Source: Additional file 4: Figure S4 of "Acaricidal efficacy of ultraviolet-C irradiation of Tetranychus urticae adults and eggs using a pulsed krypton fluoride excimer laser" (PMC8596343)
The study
The authors expose adult females and eggs of the two-spotted spider mite, Tetranychus urticae, to a pulsed krypton fluoride excimer laser (248 nm) at several doses and exposure times, then assess adult mortality and egg hatching. The mites came from citrus orchards in Tunisia and were reared in the laboratory on common bean (Phaseolus vulgaris) leaves.

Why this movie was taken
It shows the test animals and is cited where the paper says that only young adult females (24 h old) were used in the bioassay. The caption describes live mites and egg on a leaf. No irradiation is mentioned for this recording, so it is probably untreated material, but this is not stated. It is a single-panel colour view at magnification, with no fluorescent marker; colours are those of the specimen and leaf. No clock, scale bar or labels are seen in the first and last frames; frame interval and scale are not given.

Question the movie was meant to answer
What do the mite and egg look like on the leaf, and what, if anything, changes in posture, position or appearance during the recording?

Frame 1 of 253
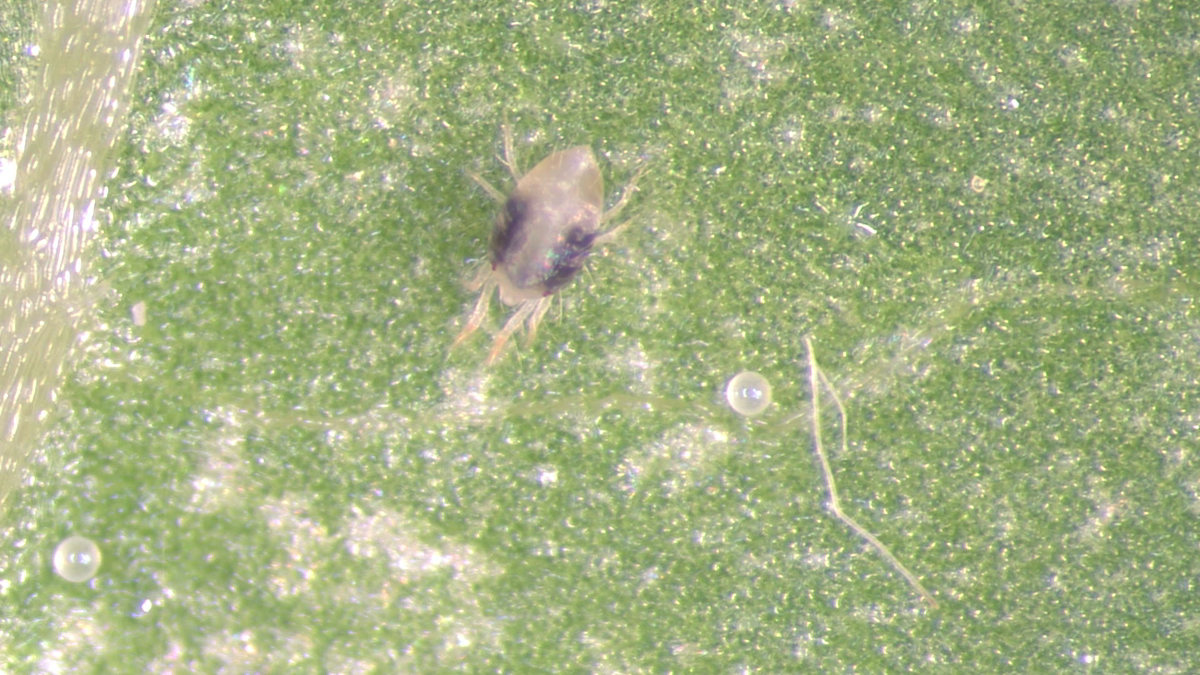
The system is a plant-feeding mite on its host: an adult *Tetranychus urticae*, two eggs, and the leaf that feeds her and carries her brood. Spider mites are known to slip a fine stylet between epidermal cells or through a stoma and empty single mesophyll cells; pale spots form only later (PMC4961969). The whitish patches here are therefore probably scars of earlier feeding, by her or others, though surface glare may add to them.

The mite stands on all eight legs with her head end toward the eggs' side of the leaf, marked by a pigmented eye spot on each shoulder. The two dark flank patches are midgut contents seen through translucent cuticle, the source of the name two-spotted (PMC6142783), so she has fed. Her body is nearly four egg diameters long, which fits a female, and its tapered rear suggests that she is young. A pale oval on the left of her rear, almost an egg long, could be a maturing egg or gut fluid; who laid these two eggs is unknown.

Both eggs are smooth, nearly clear spheres with no embryonic eye spots visible, probably early in development. Their clarity and her thin cuticle suggest why the study tests UV-C on both stages, with adult death and failed hatching as readouts. This recording probably shows the untreated condition. Her spread legs support her body, but one frame cannot tell resting, feeding or walking apart.

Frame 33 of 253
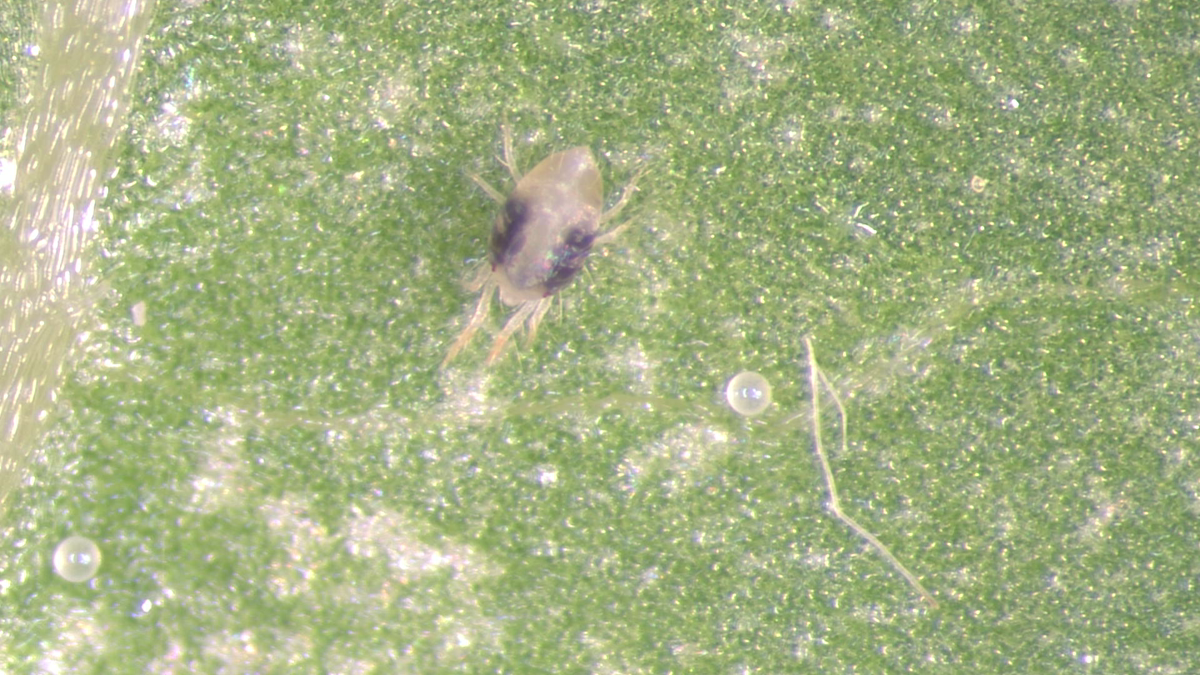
The mite is alive and holding her place, and her one clear action is to reach forward with a foreleg. Late in the interval, the front leg on her right side straightens and sets its tip slightly farther ahead, while her body and the hind two pairs of legs stay planted. This is a single-leg adjustment and not a walking step, since the other legs do not follow and her body does not advance.

In mites generally, muscles flex the legs, and blood pressure helps extend some joints. Spider mite forelegs also carry touch and chemical sensory hairs, so she is probably probing the leaf or resetting her grip. A fixed body would also suit feeding with inserted stylets, but her mouthparts are hidden beneath her.

The dark midgut contents keep their places along both flanks, with no clear sign of gut movement or defecation. Both eggs look unchanged, as expected if the interval is short compared with the days an embryo needs.

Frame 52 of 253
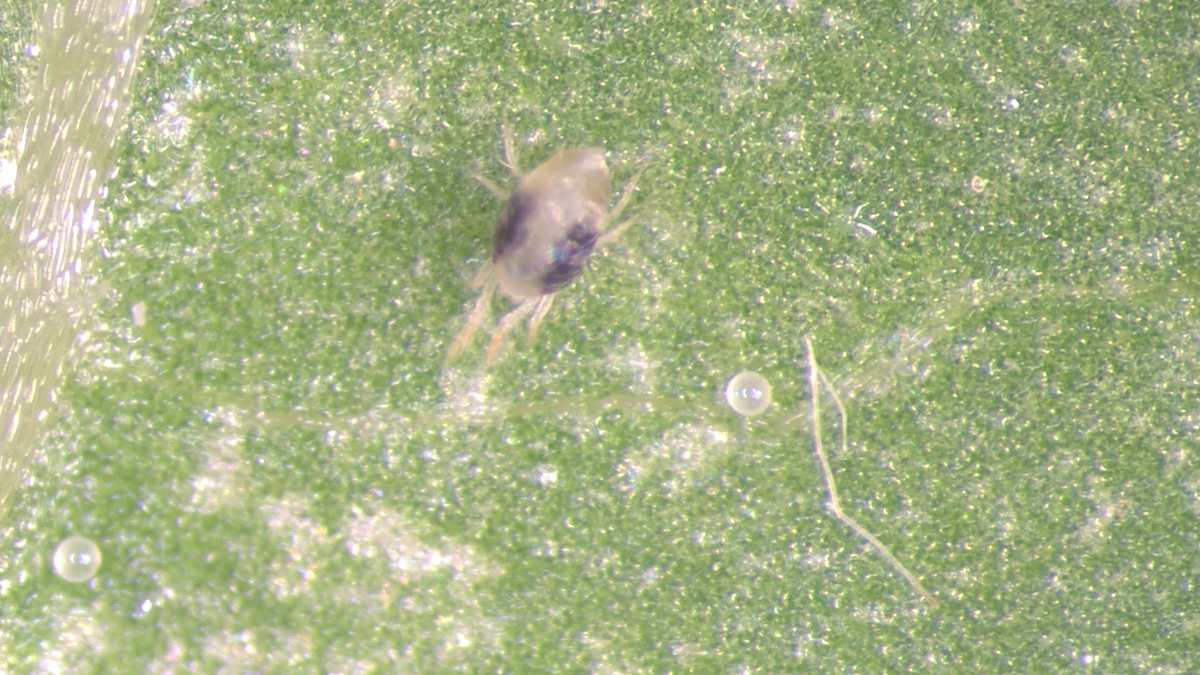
The mite holds her stance for most of this interval, then heaves her trunk on planted legs. Her right foreleg does not simply stay where she set it: it draws in slightly and reaches out again just before the heave. Over the same frames her front edge flattens and her trunk creeps backward by less than a tenth of an egg diameter, so she is making small adjustments before the larger movement.

In the last frame her trunk shifts a little further back and begins to turn, her rear going to her left, and her outline and front legs blur while the leaf and eggs stay sharp; the animal herself is moving or rising out of focus. The hind feet stay nearly in place, so leg muscles are probably shifting or lifting the body over its footholds. This could be the start of a step, a change of grip, or her pulling her mouthparts off the leaf. Drawing back at the front would fit that last option, but the hidden stylets leave it open.

The gut patches shift with the trunk, so this is not evidence of gut contraction. Both eggs remain unchanged.

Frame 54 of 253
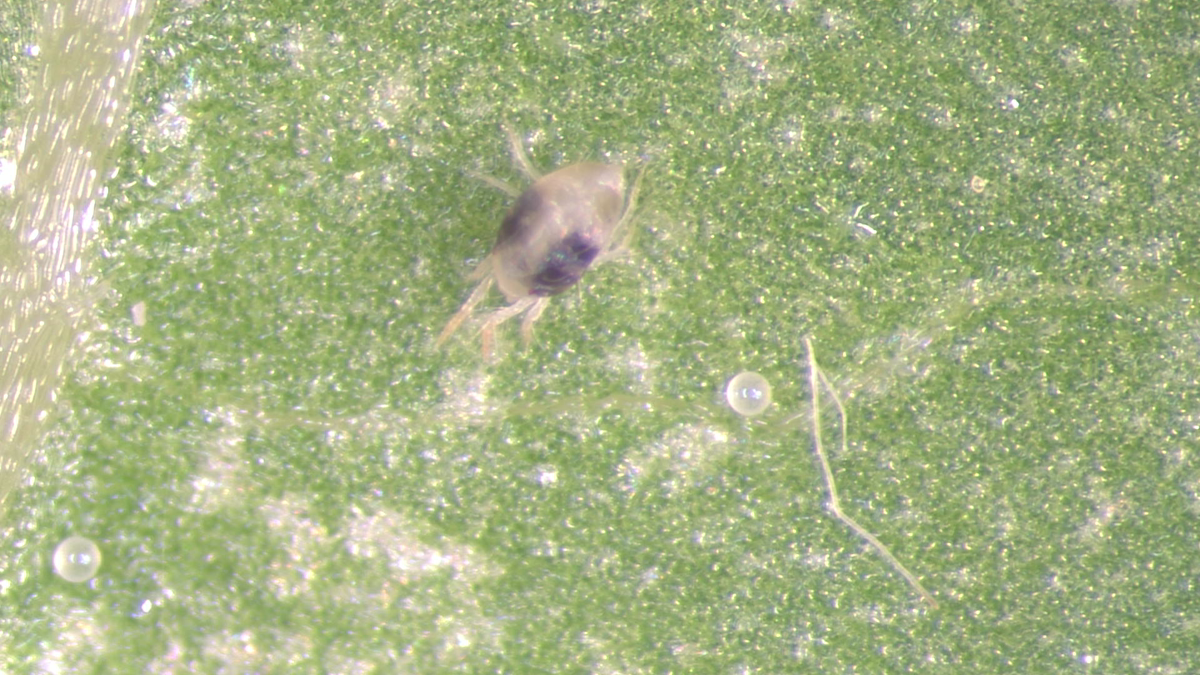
The mite is now turning in place, swinging her rear to her left so that her head end points further to her right, by roughly 10 to 15 degrees in two frames. Her hind feet hardly move. The left hind legs fold against her flank as the trunk comes over them, while the right hind legs stretch out behind their footholds. That pattern suggests opposing leg muscle action on the two sides, probably pulling on one and pushing or yielding on the other.

The visible forelegs sweep slightly to her right and look sharper again by the end, so at least some front feet have probably been reset. This makes the earlier heave look like the start of a turn rather than just a lift. Her head end moves much less than her rear, so the pivot lies near the front; mouthparts still touching the leaf remain possible but unseen.

The right midgut patch looks fainter, probably from a slight roll or focus change, not gut emptying. The eggs are unchanged.

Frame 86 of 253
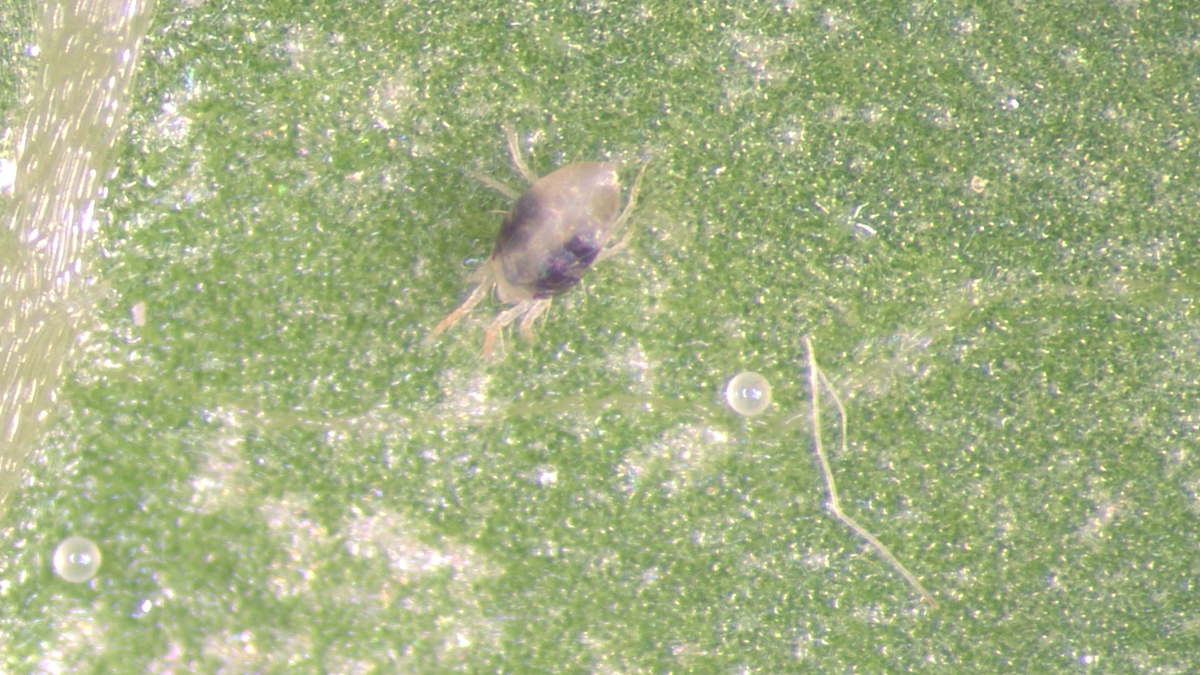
The mite has finished her turn and keeps most of the new heading, so the heave and pivot look like a brief change of position rather than the start of a walk. Her outline sharpens within the first few frames, and over the rest of the interval her trunk eases back by roughly 5 degrees over nearly fixed hind feet, as if strained legs were relaxing.

Only her right foreleg clearly keeps working. It draws in soon after the turn, stays flexed for most of the interval, then reaches out again at the end, its tip a little further to her right than before. The other forelegs barely change, so this is another isolated reach like the earlier ones. Repeated use of one front leg on a nearly still body fits probing with its sensory hairs or a search for a better foothold. Her nearly still head end would also allow feeding, but the stylets remain hidden.

Both midgut patches hold their pattern. The right one is clearer now, and the right eye spot, lost from view during the turn, is visible again; both support a roll toward her right side as the cause of the earlier fading. The eggs are unchanged.

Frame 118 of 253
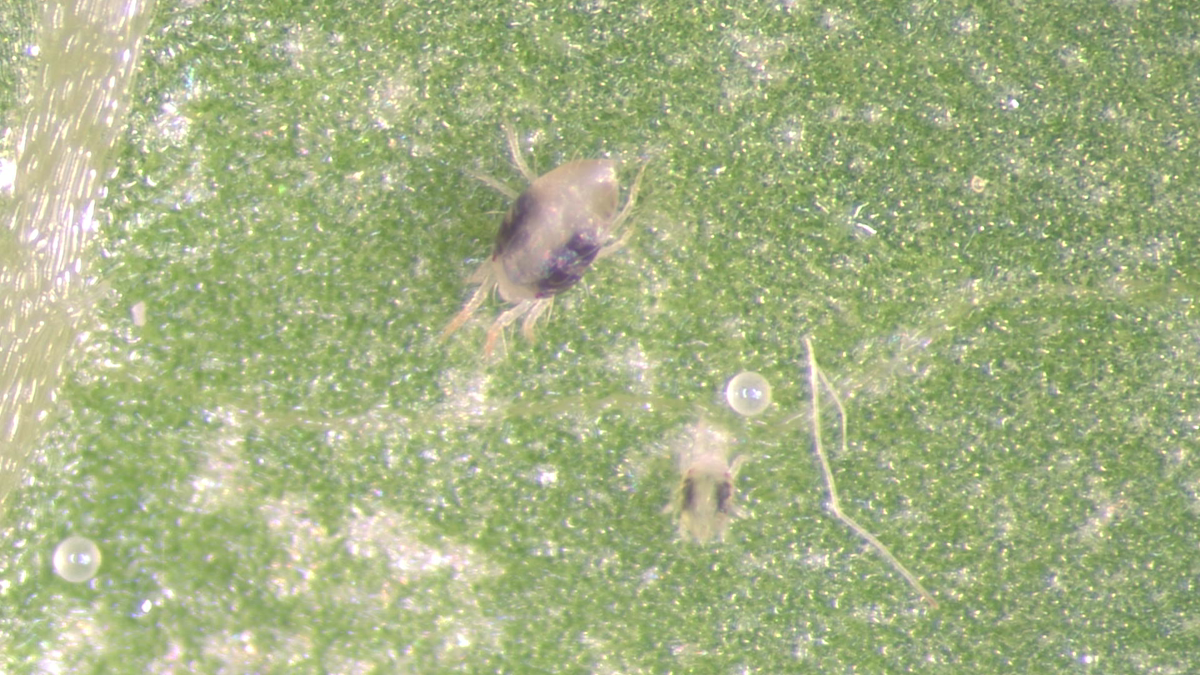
A second, smaller mite walks into the scene from the leaf ahead of the resident and makes a close approach to the nearer egg. It enters quickly, veers to its left, slows almost to a stop, then curves back and continues more slowly onto the pale leaf patch beside the egg. There it stretches its right foreleg to within about a quarter of an egg diameter of the egg, draws the leg back, and stands still for the last two frames. Forelegs in spider mites carry touch and chemical hairs, so it may have sampled the egg or its surroundings; contact is not visible, and the pale leaf could equally be what stopped it.

The newcomer is about two egg diameters long, pale and blunt-ended, with a dark midgut patch along each flank. It has therefore fed, and is probably a nymph; a male would usually taper more toward the rear. Its body advances over changing footholds, so this is true walking, unlike the resident's turn in place.

The resident does not walk or visibly react. Her trunk eases back by another two or three degrees, and her right foreleg draws in slightly, mostly before the newcomer nears the egg. Both eggs stay put and unchanged.

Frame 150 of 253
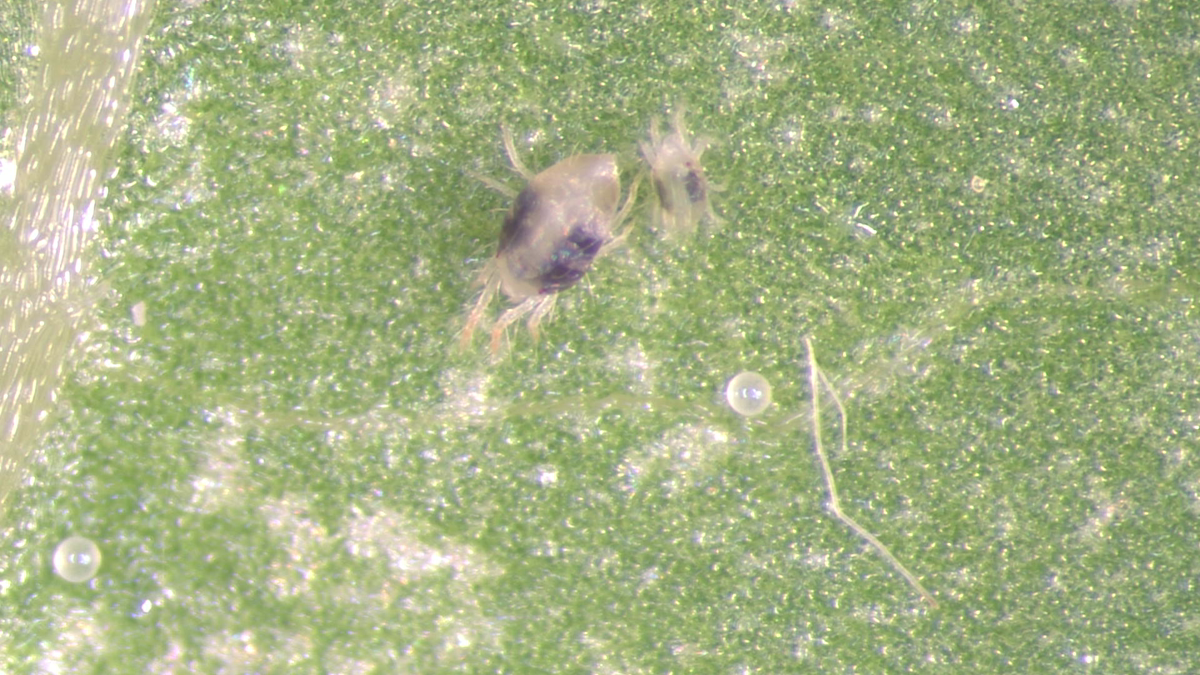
The smaller mite stays halted beside the egg for a further two frames, then turns to its left, away from the egg, and runs to the resident's front left side. There it slows and turns to follow her left flank toward her rear. After a faster stretch alongside her, it nearly halts beside her rear, swinging its head slightly toward her. These slow points and turns suggest that touch or chemical cues sensed by its forelegs steer it around an obstacle, or that it is briefly inspecting her; contact is not resolved. Its blunt rear still suggests a nymph, without excluding a male.

The resident keeps her footholds but draws back twice. As the newcomer runs up in front of her, her trunk slides straight backward by about an eighth of an egg diameter and turns back about three degrees; the motion starts while the newcomer is still two to three egg diameters away. Her left hind legs flex with this shift and her right foreleg draws in. A second, smaller retreat comes as the newcomer passes her left flank, and she then eases partly forward again. The timing suggests that she senses a neighbour, perhaps by vibration or sight at first since touch was not yet possible, but she has made a smaller backward shift when alone, so coincidence remains possible.

She shows no flight or attack. Her gut patches and both eggs remain unchanged.

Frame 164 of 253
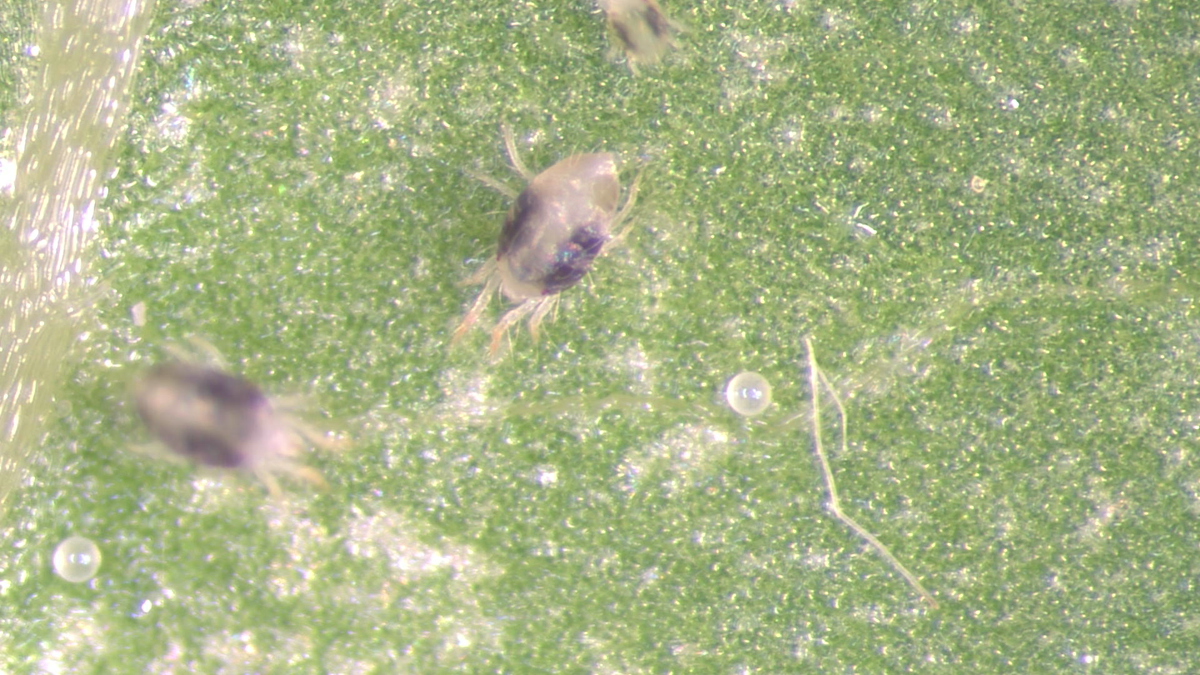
The two visitors now pass in succession: the small mite leaves behind the resident's rear, and a third, larger mite runs in from the midrib. The small mite creeps forward, turns slightly around her rear, then speeds up and is almost out of view. It never stays with her, so a brief inspection or a detour fits better than sustained courtship or guarding.

The third mite covers more than its own body length within about three frames, then veers to its right. Its body is about three egg diameters long, with a broad, rounded rear and large dark midgut patches, so it is well fed and probably an adult female, though a late nymph is possible. Its forelegs lead, as expected if they sample the leaf. Speed and height above the focal plane blur its stepping.

The resident stays put after her small retreat and does not go forward to her old stance as the neighbour departs. Her hind legs change little, and her right foreleg stays drawn in. If the retreat was a response, it outlasts the visitor; routine resettling would look the same. The eggs are unchanged.

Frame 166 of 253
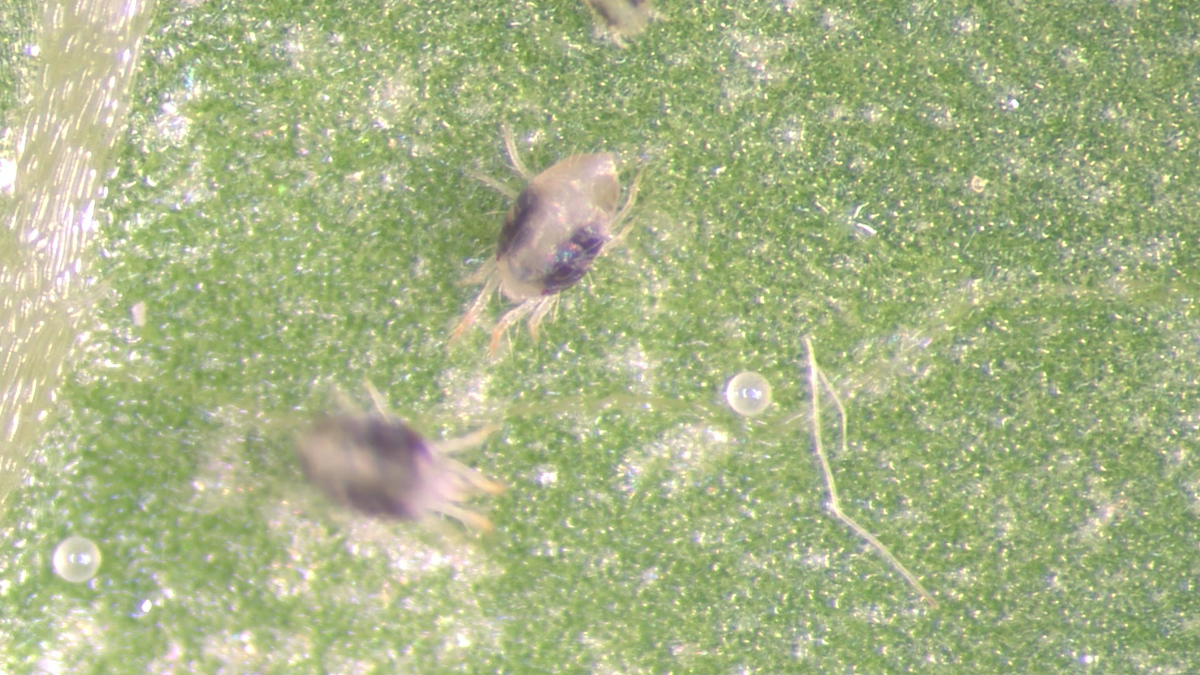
The third mite keeps running at a nearly steady pace, covering slightly more than its own body length in two frames and crossing pale, probably fed-on leaf without pausing. It first continues its rightward veer, then swings back a little to its left, so its course now leads across the leaf ahead of the resident's head. The earlier veer was therefore a small steering correction, not a turn away.

Its legs take up different positions in each frame on both sides, with a left foreleg reaching forward and then a left hind leg spread outward. Mites generally walk by alternating groups of legs, but these frames are too far apart to show that pattern. Running over probable feeding scars without stopping suggests travel or searching rather than feeding.

The resident does not visibly respond to the neighbour passing ahead of her. The small mite is almost gone, still moving away, and both eggs are unchanged.

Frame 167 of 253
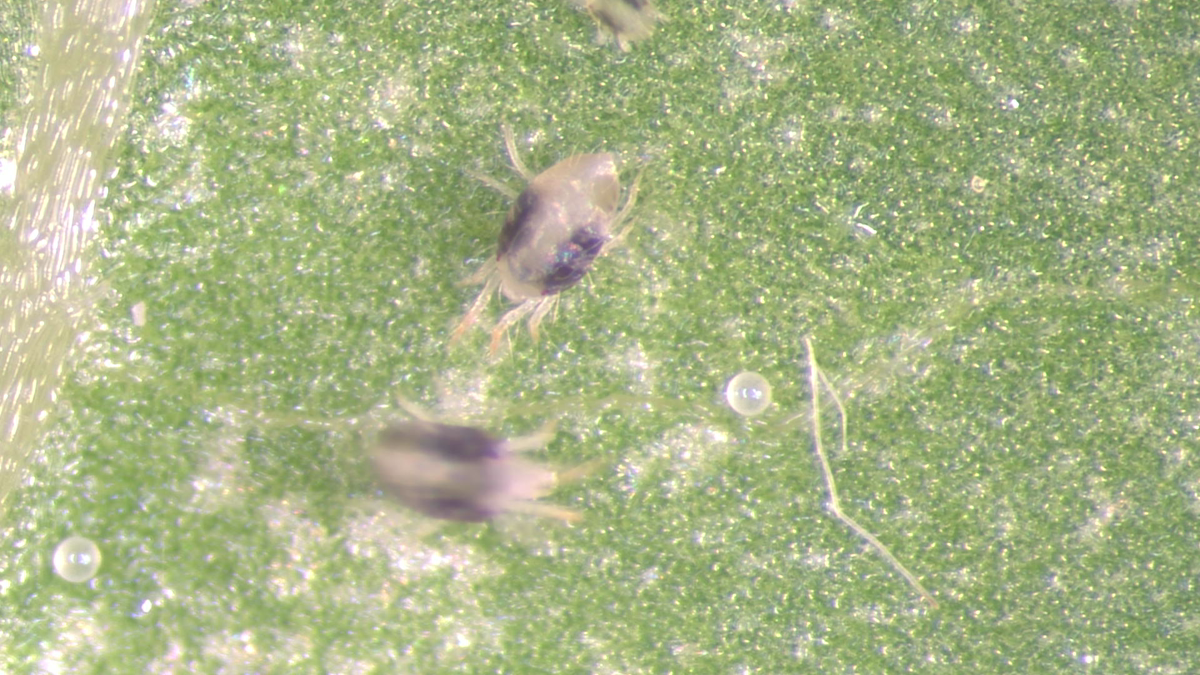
The third mite keeps up its run, advancing about half a body length in one frame, and turns slightly to its left by roughly 10 to 15 degrees. This continues the swing noted before and takes it straight across the leaf ahead of the resident's head. Small left and right corrections without a pause suggest that it is steering as it runs, probably through unequal strides on its two sides.

Its forelegs remain stretched ahead, while a left rear leg now points more backward relative to the trunk. That fits a leg nearing the end of its push, but blur leaves open that it is a different leg. Its midgut now reads as two dark bands beside a paler midline, supporting a well-fed animal.

The passing mite is only about one and a half egg diameters from the resident's foreleg tips, yet she shows no visible response. The small mite has scarcely moved, and both eggs are unchanged.

